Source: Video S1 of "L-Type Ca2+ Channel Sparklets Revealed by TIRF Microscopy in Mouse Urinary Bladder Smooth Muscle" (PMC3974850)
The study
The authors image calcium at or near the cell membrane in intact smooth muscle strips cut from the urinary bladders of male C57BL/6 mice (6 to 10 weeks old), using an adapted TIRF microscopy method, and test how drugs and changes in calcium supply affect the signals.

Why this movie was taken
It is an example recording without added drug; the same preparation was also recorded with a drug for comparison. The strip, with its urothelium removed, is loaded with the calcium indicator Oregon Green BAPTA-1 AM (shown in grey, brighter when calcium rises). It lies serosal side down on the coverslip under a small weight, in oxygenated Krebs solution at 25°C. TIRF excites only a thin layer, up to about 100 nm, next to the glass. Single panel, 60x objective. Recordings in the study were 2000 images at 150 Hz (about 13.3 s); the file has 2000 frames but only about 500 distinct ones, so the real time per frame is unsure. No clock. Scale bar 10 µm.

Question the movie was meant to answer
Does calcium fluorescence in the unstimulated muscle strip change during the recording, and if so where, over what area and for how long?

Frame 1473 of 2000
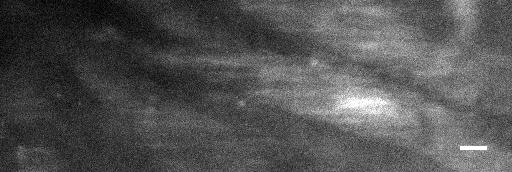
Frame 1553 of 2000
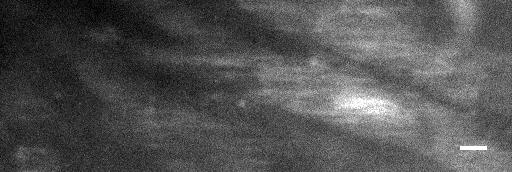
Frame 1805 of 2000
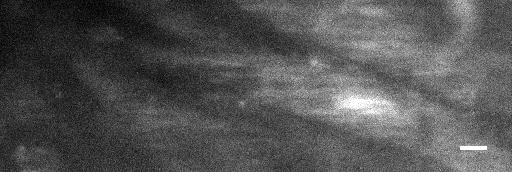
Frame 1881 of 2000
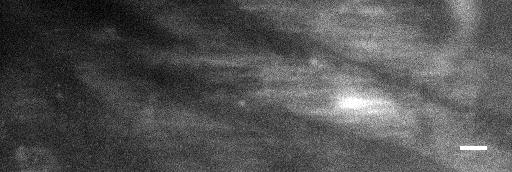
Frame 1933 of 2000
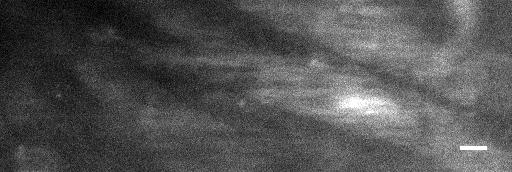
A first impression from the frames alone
A 22 µm cell segment rises slowly and strongly without the rest of the cell. The notes report a segment averaging 11% and up to 19% locally, the largest local amplitude cited, with a slower rise than the compact events and no filling beyond it. It is too long for one point source and too confined for an action potential. Possible explanations are a row of sites opening in succession, store release that fails to propagate, or a short process of a different cell, such as an interstitial cell (all inference). The same line of tissue took part in the whole-cell transient, so one cell may use two modes of signalling.

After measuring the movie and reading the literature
A short calcium rise stays in one segment
In resting mouse bladder muscle, one thin strip about 20 µm long showed a single calcium rise lasting roughly half a second, probably starting near its middle and reaching the ends slightly later, which looks like a short version of the calcium waves the authors already show in another movie.

What cannot be tested comes first: no store blocker, calcium removal or cell marker exists for this field, and there is one event. The cause and the cell type are therefore inferred.

The event itself is real. A narrow oblique strip at the upper left, about 19-20 by 4 µm, brightens by 12-14% on average, peaks near frame 1713 and is largely over by about 1760. None of 280 shifted copies of the same probe exceeds it. Movement is at most 0.05 px and image gradients explain 4% of the change.

Two parts of the first reader's description fail. It is not the strongest event: the bright patch and the whole-cell transient rise about two to four times more in grey levels, and the patch is also higher in ratio. And the strip is not shown to belong to the cell that flashed near frame 813; inside the strip that flash is within two standard deviations of noise.

Does it start at a point or all together? Not together. The upper end lags the middle in 12 of 12 settings and the lower end in 11 of 12, with cross-correlation lags of 8 and 12 frames. The middle-first order is only moderately secure: bootstrap support is at least 0.95 in 5 of 12 settings and falls to 0.37 in the worst, because the lower third was already 5% up beforehand. Amplitude does not fall away from the middle, which argues against diffusion from one source. At 150 Hz the spread is roughly 55-145 µm/s and the half-width 0.43 s, too long for nearly all of the paper's sparklets.

The likeliest reading is a short intracellular wave (about 60%). Confinement is less certain: the stretch just below the strip hardly shows the whole-cell transient (+1.7%), so it is a weak control, while tissue 30-60 px below does show that transient (+5.5%) but not this event (-1.8%). A longer wave clipped by the thin illuminated layer remains possible.

Video S4, which the authors label as intracellular waves, has 3 events of 16-18 µm, 1 of them clearly middle-first. Videos S2 and S3 have none of this kind; with one recording the absence under the channel blocker in S2 is not evidence of drug sensitivity.

The paper does not mention this event, and its counting rule would drop it, but it names the class in the Fig 1 legend and in Videos S3-S4. All seven figures and Table S1 were viewed. This is one unlabelled example of a known kind; the original 150 Hz data with store depletion and staining would decide the rest.

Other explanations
1. Longer wave seen only where the cell touches the glass, about 18%. For: TIRF depth about 100 nm; the whole-cell transient gives only +1.7% (null sd 2.0%) in the 6-26 px just below the strip, so that gap is not a proven visible control. Against: 30-60 px below it does light up in the whole-cell transient (+5.5%) but not here (-1.8%), and the gap itself lights at frames 400-500 and near 1280.

2. Several membrane channel sites opening in succession, about 12%. For: patchy maxima, lower-half precursor, uneven onsets. Against: 64-frame width; sparklets mostly last tens of ms.

3. Process of an interstitial cell, about 7%. For: thin, unstained. Against: guinea-pig lamina propria interstitial events average 17 s (PMC3541194); detrusor interstitial kinetics were not compared.

4. Movement, focus or noise, about 3%: not supported at the measured level.

5. Action potential, below 1%: confined and slow.

6. One cell using two modes: cannot tell; shared cell not shown.

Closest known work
Nearest: PMC3974850 (the source, opened). Same tissue, method and class (intracellular waves, Video S4). Left as new: only one unlabelled example in Video S1, probably starting mid-segment and staying within about 20 µm.

PMC13134435 (opened, passages): review; urethral muscle waves in situ stay within one cell. Differs: urethra; no 20 µm limit in the passages read.

PMC3541194 (opened, passages): guinea-pig bladder interstitial cells and muscle oscillate independently; signals can run from branches to cell body. Differs: species, seconds-long events.

PMC7021722 (opened, passages): mouse detrusor slices with spontaneously active cells; no sub-cellular waves in the passages read.

PMC13506759 (opened, passages): mouse detrusor at 1.9 Hz, too slow for this.

PMC12717227 (opened, passages): review of BK-RyR coupling; waves mentioned for urethra.

Classical isolated bladder cell work (e.g. Ji et al. 2002, cited in PMC12717227) was not opened, so novelty is not fully tested.

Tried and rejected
Simultaneous rise: not supported by onsets or lags. 'Strongest event': rejected in grey levels and against the patch in ratio. Movement: not supported. My first statement of 0.98 support for middle-first: too strong, narrowed after baselines and thresholds were varied. My first statement that one Video S4 event clearly travels in one direction: 0 of 3 pass a strict one-way order test (best 0.63), so withdrawn; 1 of 3 is middle-first. A recurrent slow wave along the whole line: velocity stack 0.0172 against null maximum 0.0163 in 100 shuffles, but line and window were chosen after viewing and peak times are not monotonic, so not claimed. S1 and S2 percentages not compared because offsets differ (S2 = 0.70 x S1 + 36.3).

